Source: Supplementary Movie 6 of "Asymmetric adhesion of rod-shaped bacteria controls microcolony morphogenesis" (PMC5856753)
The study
The authors grow rod-shaped bacteria (Escherichia coli and Pseudomonas aeruginosa) confined against a surface, film single cells and microcolonies, and measure how they attach to the surface, using force microscopy, laser ablation, adhesion mutants and simulations.

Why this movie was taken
It is a force microscopy recording of one E. coli microcolony (strain not named in the caption; probably wild type) growing between a rigid agarose pad and a soft (4 kPa) polyacrylamide gel. Fluorescent 200 nm beads embedded in the gel are tracked to measure its deformation, from which stress is calculated; the first frame serves as the undeformed reference. Left: phase contrast, bacteria dark. Right: calculated stress map of the same field, blue 0 Pa to red 200 Pa. Clock in hours and minutes, running from 00:00 to 05:15. The caption says one image every 3 min, but the clock and 64 frames suggest about 5 min. Scale bar 5 µm.

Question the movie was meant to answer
What stress does a microcolony exert on the gel as it grows, and how is it distributed in space and time?

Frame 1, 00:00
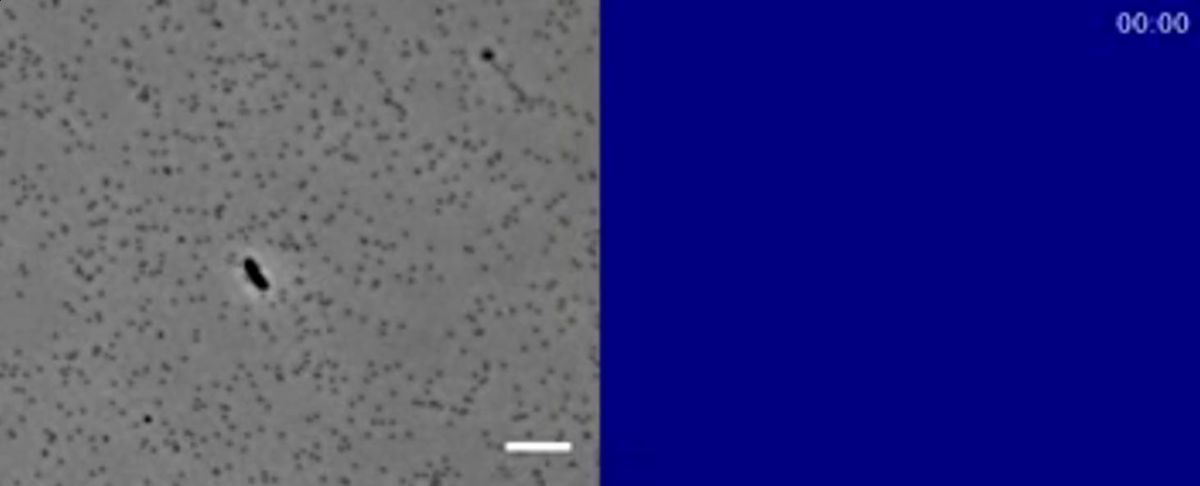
A single *E. coli* rod, about 3 µm long, sits between rigid agarose and a soft polyacrylamide gel, and it is the founder of the microcolony to come. In such a rod, turgor stretches the envelope while new peptidoglycan is inserted along the side wall, so the cell lengthens at nearly constant width, divides at its middle and leaves its daughters end to end. Adhesins and other surface structures can bind the envelope to the substrate, often unevenly along the cell; in other work, old poles frequently hold more firmly. A bound cell that elongates must slide, break its bonds or drag the surface with it. Daughters that stay attached also resist being pushed apart, so growth can load both the neighbouring cells and the gel.

The gel reports that load: the small dark specks scattered around the cell are probably its embedded beads, and their displacement is converted to stress. The experiment asks how large this stress becomes and whether it gathers under particular cells, poles or regions of the colony.

For now the map is uniformly zero because this frame defines the undeformed state. It does not show that the cell is unattached or force-free; any deformation it already causes is subtracted from everything that follows.

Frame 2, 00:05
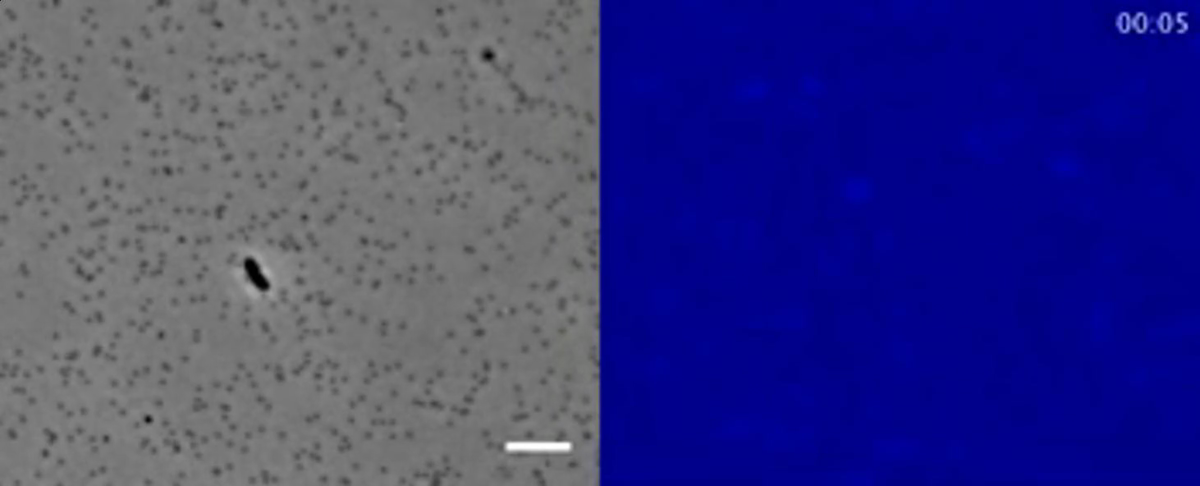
The founder cell has not visibly lengthened, turned or moved in these five minutes, and it exerts no stress on the gel that can be told from background. Faint patches now dot the map, well below the top of the 200 Pa scale, but they are scattered across bare gel and none sits under the rod or at its poles. They most likely reflect small errors in bead tracking or slight settling of the gel, and so show roughly how large a signal must be before it can be credited to the bacterium.

The lack of growth is not informative yet. A rod doubling every 30 to 40 minutes would add only about 0.3 µm in this time, close to what can be resolved here, and a cell newly placed under the gel may also be in lag. So little elongation means little new load, whether the cell is firmly bound or free to slide.

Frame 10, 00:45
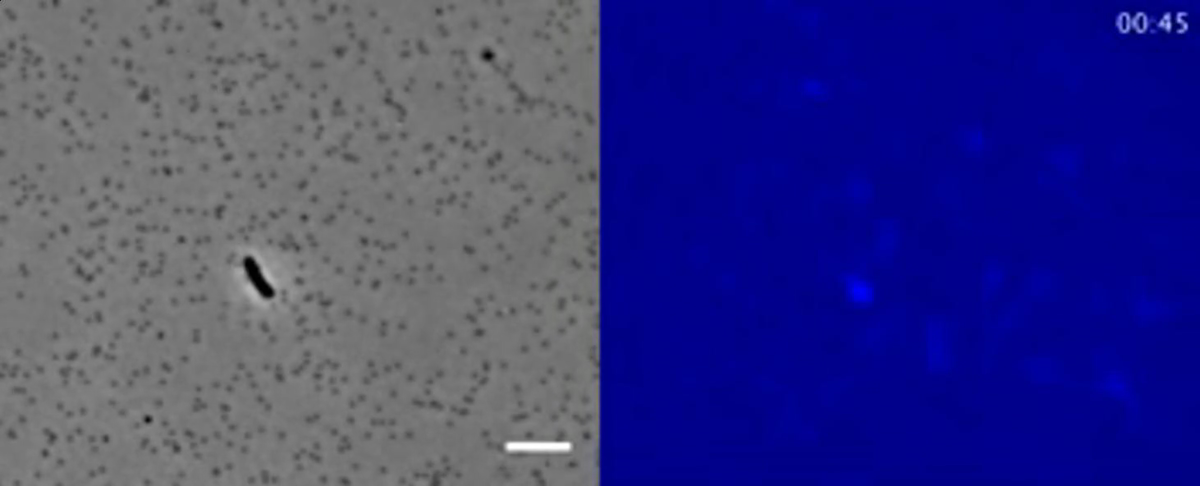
The founder cell is now clearly growing and has begun to load the gel under itself. It has lengthened from about 3.0 to 3.8 µm at nearly constant width, with most of the gain after about 00:20 and no visible division. That is slower than the 30 to 40 minute doubling I assumed, and fits a cell emerging from lag.

Elongation is one-sided: the upper-left pole has stayed almost in place while the opposite pole has advanced. Since side-wall insertion lengthens the whole cylinder, the stationary end is probably held more firmly, perhaps as the old pole, though this movie does not show pole age.

A focal stress, probably around 20 Pa, lies beneath the rod just behind the advancing pole. It was faint at 00:40 and now exceeds the bare-gel patches. Adhesive contacts there may be dragging the gel as the envelope extends, with the balancing force too diffuse to detect or borne by the agarose. Its persistence will be the test.

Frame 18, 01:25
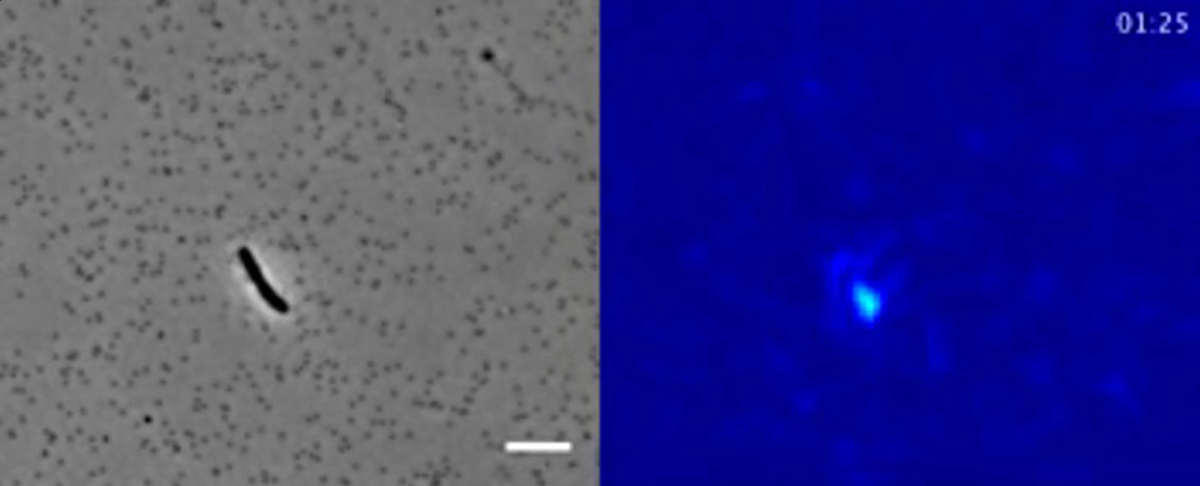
The founder cell is now growing steadily, and the gel stress rises with it. The focus beneath its advancing half has persisted and strengthened, so it is real loading by the bacterium. It climbs from roughly 20 to 50 Pa by about 01:00, holds until 01:20 and then reaches roughly 70 Pa, shifting about 1 µm in the direction of growth. The rod lengthens from 3.8 to about 6.5 µm with no visible division, equivalent to doubling in about 55 minutes.

Both poles now advance, by about 0.8 and 1.8 µm, so the upper-left pole is not the fixed anchor I suggested; if the side wall extends evenly, the stationary point lies in the upper third of the cell. The load is also no longer a simple drag along the growth axis. The force map of this same colony points it sideways, out from the convex flank of the lower half, while weaker stress beside the upper half, visible from 01:10, points the opposite way. The rod is therefore levering against the gel as it grows, bowing by up to about 0.4 µm. Uneven adhesion along its length is a likely reason, though contact with the gel alone could also transmit such a push.

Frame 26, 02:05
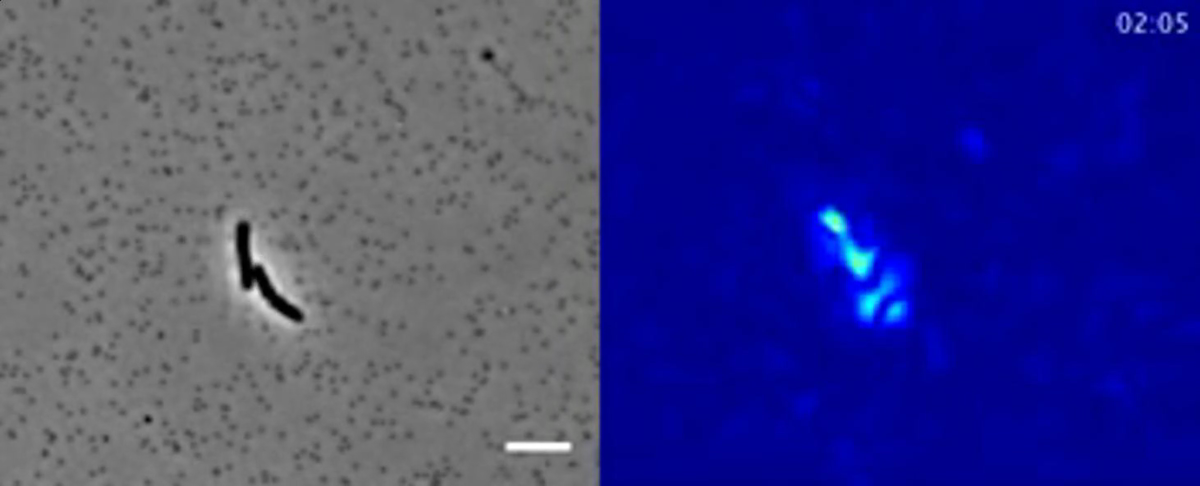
The founder cell has divided, and its daughters have slipped past each other at their new poles, redistributing stress on the gel. Combined length rises from about 6.5 to 11 µm, equivalent to doubling in roughly 50 minutes. A constriction is clear by 01:35; by 01:55 the chain has broken alignment, and by 02:05 the new poles lie side by side. Resistance at the outer ends probably compressed the pair until the new junction buckled, and release of bending stored in the curved founder could contribute.

Before this, a second focus appeared at the lower outer pole. As alignment breaks, stress near the upper outer pole jumps to roughly 140 Pa at 01:55 and 02:00, then falls to about 90 Pa by 02:05 as another focus forms near the new poles. In the force map of this colony the upper load first points outward ahead of the pole, as expected if the elongating pair presses or drags the gel forward there; it then stays at one spot while the pole swings sideways away from it, so the turn itself is not what drags it. The upper pole now advances farther than the lower, so the stationary point I placed in the upper third was not a lasting anchor.

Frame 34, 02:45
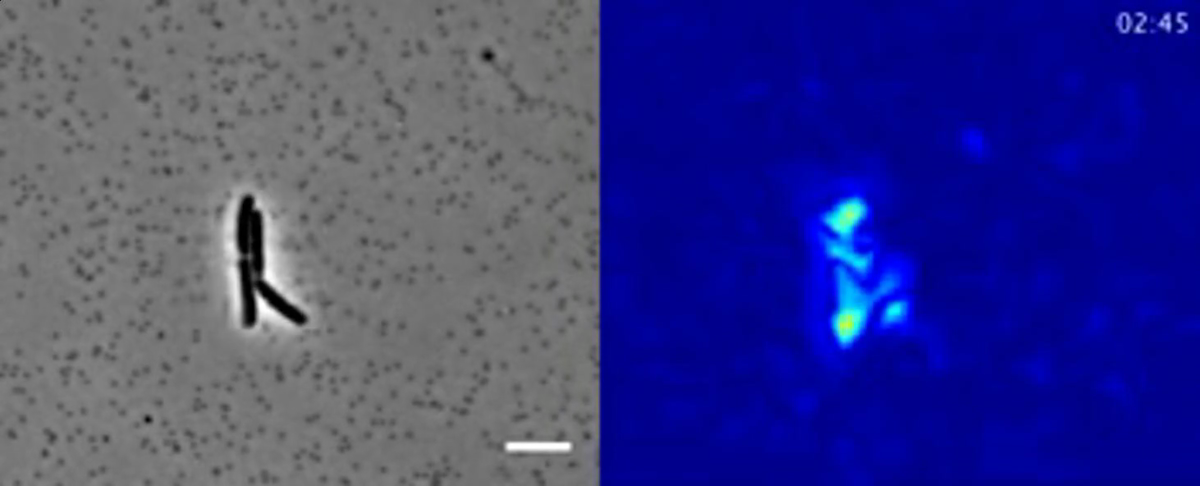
The microcolony has completed a second division round, and its four cells are pairing side by side while the main loads shift toward the outer poles. Combined length rises from about 11 to 20 µm, equivalent to doubling in about 45 minutes. Separation is evident in the first daughter by 02:20; the other is sharply bent at midcell by then and ends as two cells at an angle.

The inner granddaughters slide past each other by about 4 µm, relieving end-to-end compression. In contrast, the lower-right outer pole moves only about 0.4 µm; stress beside it peaks near 100 Pa around 02:25, then declines. The force map of this colony points that load across the cell rather than along it, so the contact there is mainly resisting bending and pivoting, with later slip or load sharing.

Between 02:30 and 02:45 the upper focus moves beneath the advancing paired cells, and a new focus reaches about 115 Pa under the lower-left pole, pushing outward. Biomass nearly doubles without local stress exceeding the earlier 140 Pa, probably because contacts yield and re-form, spreading load over more sites.

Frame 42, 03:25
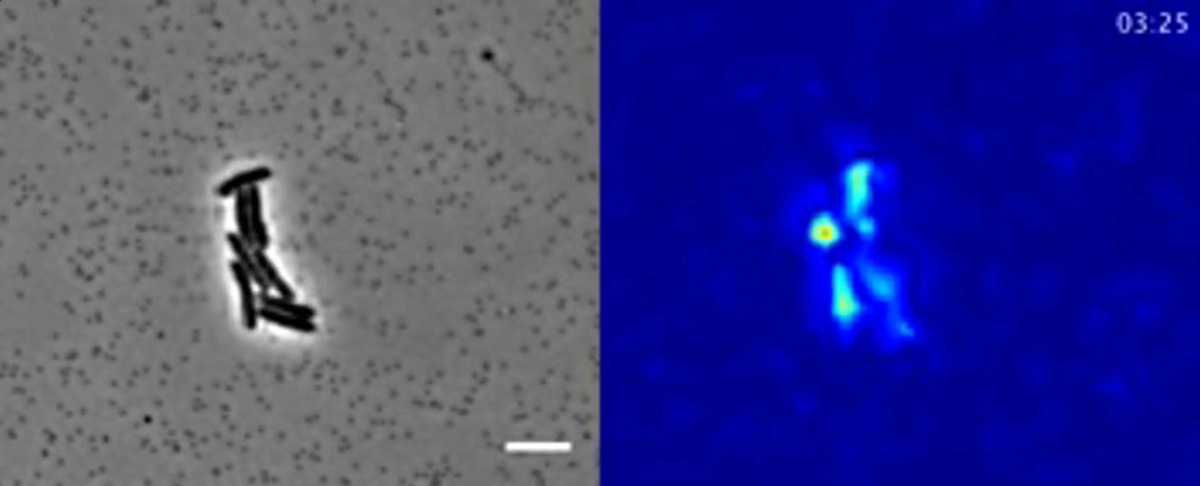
The microcolony completes a third round of division, to about eight cells, and turns from a branched chain into a compact, multi-row patch as its new cells rotate and slide. Combined length roughly doubles. By 03:00 a cell at the upper end has swung across its neighbours; by 03:05 the lower-right cell has buckled at its division site, and by 03:15 its daughters lie side by side.

The lower-left pole hardly moves. Stress there reaches about 160 Pa at 02:50 and stays high until 03:00, then roughly halves by 03:05 as the lower-right chain breaks alignment. This fits a firmly held outer pole loaded by elongation, then relieved by rearrangement or partial bond slip.

Between 03:10 and 03:20 the middle cells turn diagonal, and a compact focus near 160 Pa appears at their outward-swinging poles, easing by 03:25. A few polar adhesions are probably dragged sideways. These peaks exceed the earlier 140 Pa, so load sharing does not cap local stress as I suggested.

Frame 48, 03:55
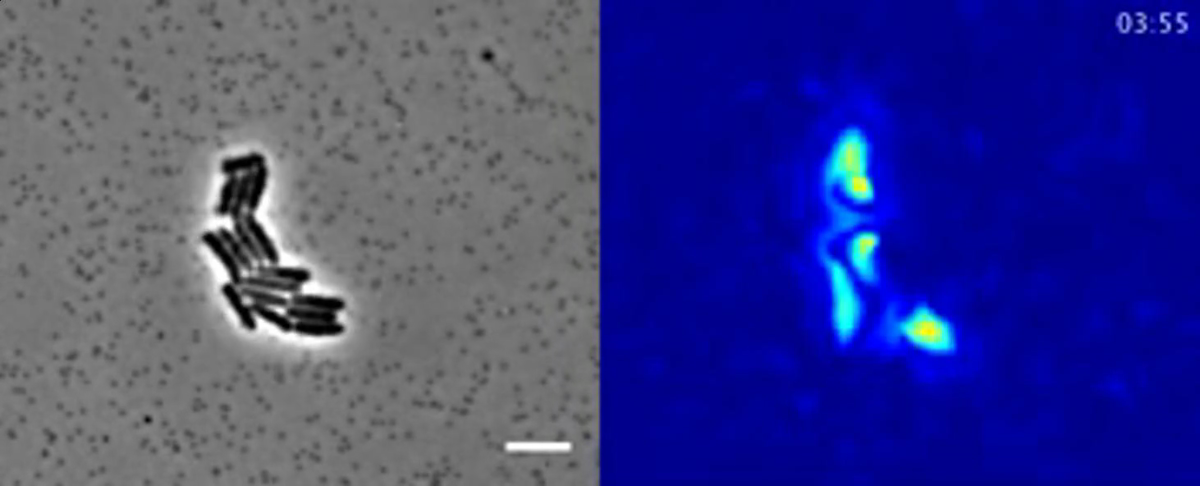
The microcolony is well into its fourth round of division, with well over a dozen cells, and folds into an L-shaped patch as its cell files buckle. The cell lying across the top bends at midcell around 03:40; by 03:45 one part lies alongside its neighbours and the other caps them.

Load passes between contact sites. The outward-swung middle poles lose their focus by 03:35, while stress at the lower-right outer pole climbs to about 140 Pa. At 03:40 that file breaks alignment and the stress dips to about 100 Pa, then returns broader and farther out as the cells slide, suggesting that contacts slip and re-form.

The lower-left pole stays put while its cell divides and the outer daughter pivots about it. The load there has moved off the pole: the focus, about 130 Pa from 03:30 to 03:40, lies on the cell's outer flank some 2 µm behind the pole and pushes outward in the force map of this colony, easing to about 80 Pa by 03:55 as the cells pivot. It is probably the packed files pressing that cell sideways, so it says little about the hold at the pole. New foci beneath the upper and middle cells show loading inside the patch too, without exceeding the earlier 160 Pa peaks.

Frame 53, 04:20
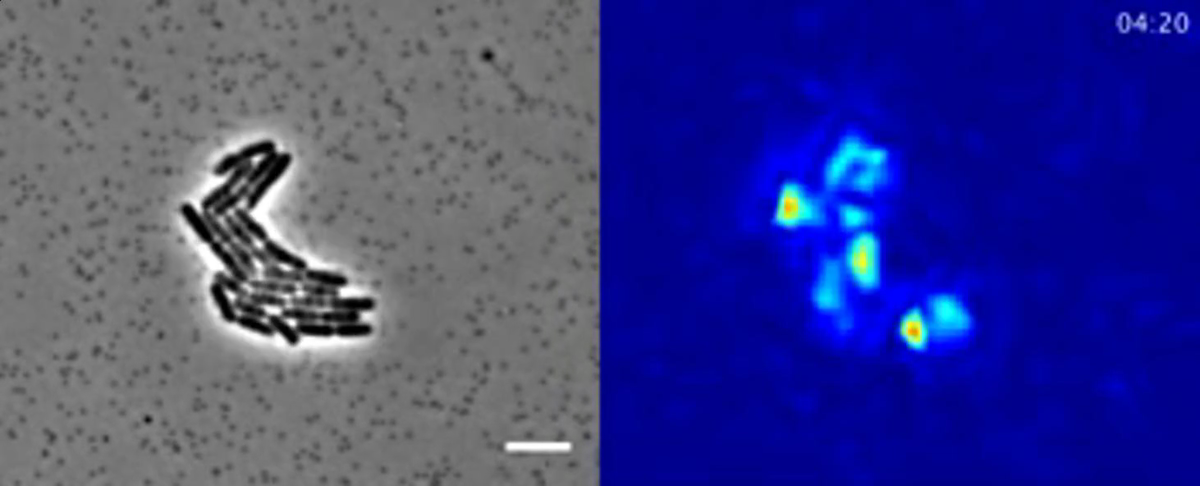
The microcolony keeps elongating and sharpens its bend into a C, while its cells load and partly release separate contact sites. The upper group leans over as its cells lengthen. Stress beneath the cell capping it jumps to roughly 190 Pa at 04:00-04:05, the highest so far and near the top of the scale, and points straight ahead in the force map of this colony: the files behind are pushing the cap forward broadside. It then more than halves by 04:10 with only modest cell movement, which favours bonds breaking or slipping over stress relief by large-scale reordering.

The middle file pushes its outer poles out by nearly 3 µm. A faint focus there from 04:05 reaches about 140 Pa by 04:20, so a polar contact is probably being dragged again. At the lower right, the outer poles advance about 2 µm, but the strongest focus goes the other way: at 04:05 it reappears more than 1 µm nearer the colony centre and then stays fixed, pushing out sideways from the file's lower flank rather than along the cells' slide. The lower-left file bends and its cells pivot after 04:10; stress there shifts, then falls by 04:20, so that contact seems to be yielding.

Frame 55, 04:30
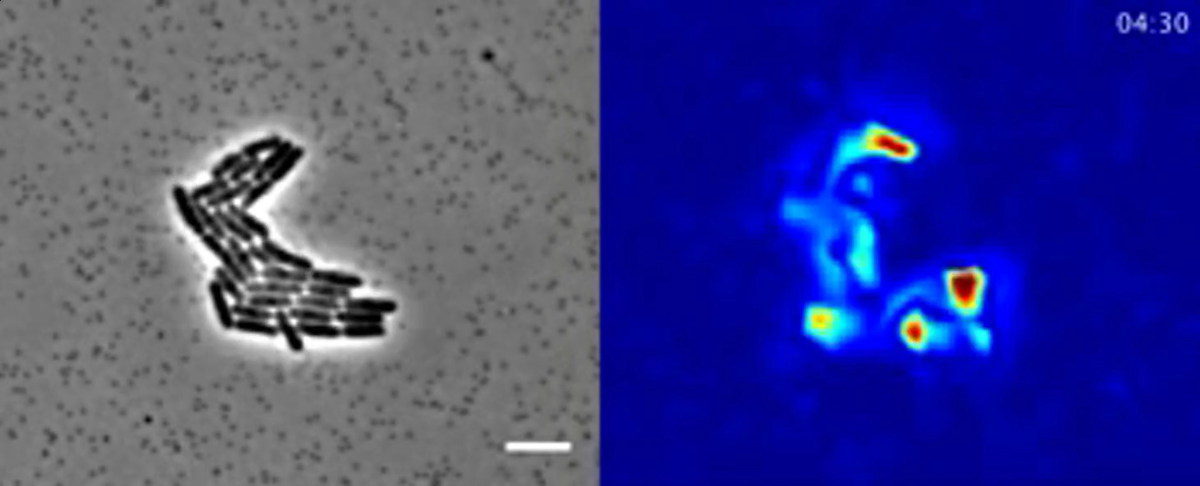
The microcolony is loading its two advancing ends far more strongly, while the outward-swung middle poles lose their hold. These middle poles advance about 1.5 µm as stress beside them falls steadily from about 140 to below 60 Pa, which fits contacts slipping or detaching. Cells at the upper and lower-right ends advance 1 to 2 µm. Between 04:25 and 04:30, stress jumps from below 100 Pa to about 200 Pa at the upper tips, and to the top of the scale beside a lower-right pole, the highest so far.

Five minutes of elongation alone would hardly double the load, so growth is probably pulling on a few newly engaged adhesions, or load has passed to them from failed contacts. Bead-tracking errors could sharpen such a sudden rise, so persistence matters. The older lower-right focus stays fixed and strengthens to about 180 Pa as cells slide past. At the lower left, a new focus reaches about 135 Pa at the colony corner, about 2 µm from the contact that yielded: the pivoted cell's outer pole now pushes outward there, so load has moved to a fresh site rather than returning to the old one.

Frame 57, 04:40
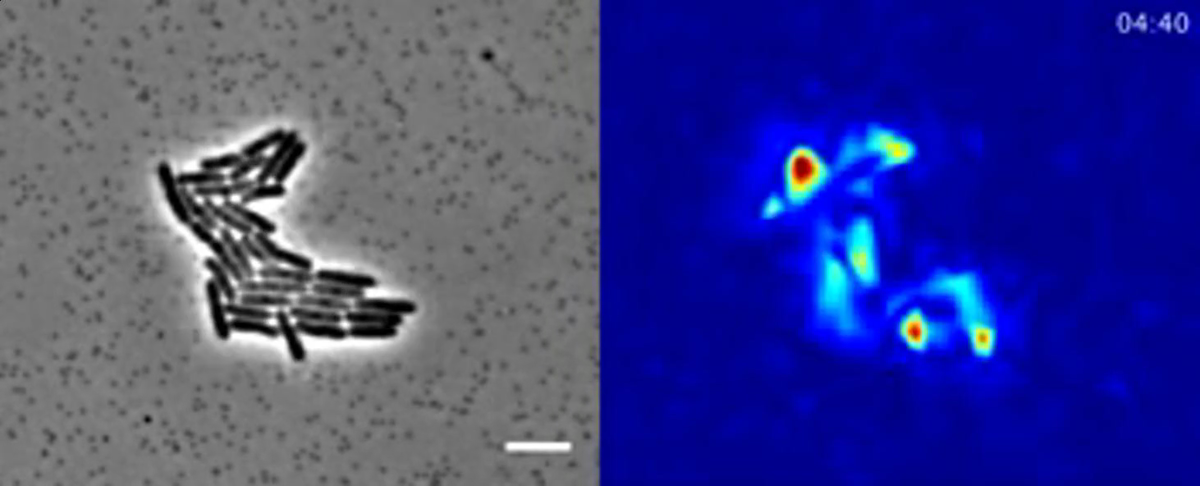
The microcolony keeps elongating at both ends while stress passes quickly between contact sites. The lower-right file advances about 1.5 µm; the top-of-scale peak beside it falls to about 70 Pa by 04:35, while stress at its outer edge climbs to about 150 Pa by 04:40. This fits a contact failing and handing load to a neighbour, but a peak confined to one frame may be partly a tracking error, so I no longer trust its height. The older focus behind stays put near 180 Pa, the most lasting load site here, still pushing out from the file's side.

The upper group fans out as its cells slide apart. Its tips barely move, yet their stress drops to about 120 Pa. By 04:40 a new top-of-scale focus appears near its outward-moving rear poles, probably where a polar adhesion is dragged, though it too needs to persist. At the lower left, focal stress fades with little cell movement, suggesting that bonds there slip.

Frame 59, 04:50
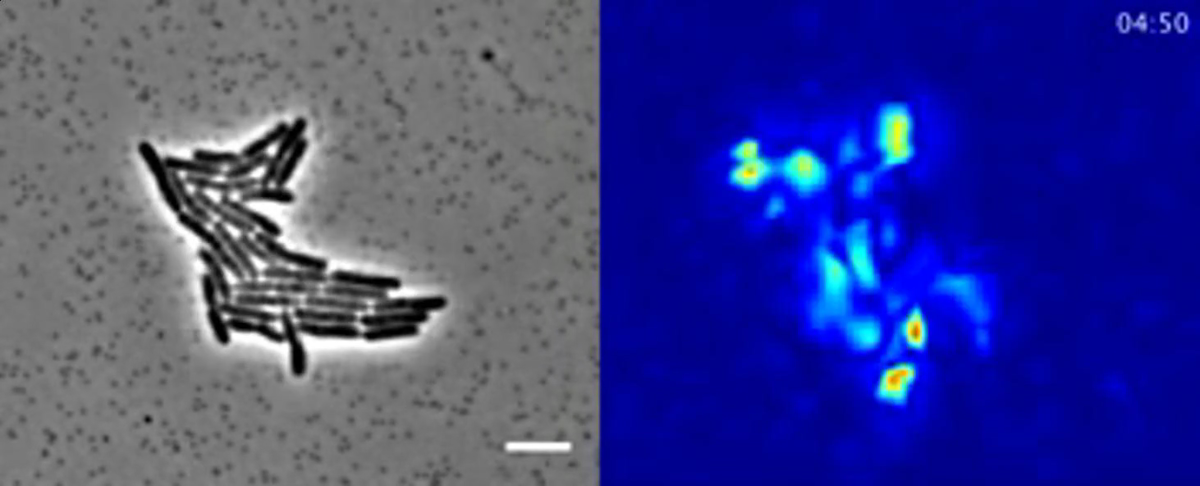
The microcolony keeps pushing outward while individual contacts load and fail. The lower-right tip advances steadily, by about 2.5 µm, but stress at that file's lower edge rises to about 185 Pa at 04:45 and drops below 60 Pa by 04:50. That focus persisted before collapsing, so a contact there probably let go. The tip does not visibly speed up, which suggests that growth, not recoil, sets its pace. The older focus stays fixed, easing only to about 160 Pa.

Beneath the colony's lower edge, a cell squeezed out across its neighbours turns more upright and pushes its outer pole out by about 1 µm. Stress near that pole rises from background to about 75 Pa and then 155 Pa, so a polar adhesion is probably being dragged.

At the upper left, the top-of-scale peak does not last, but loading does: it spreads outward and splits as the leading pole advances 2 µm, consistent with adhesions being dragged and replaced. Stress at the upper tips rises to about 190 Pa, then falls back.

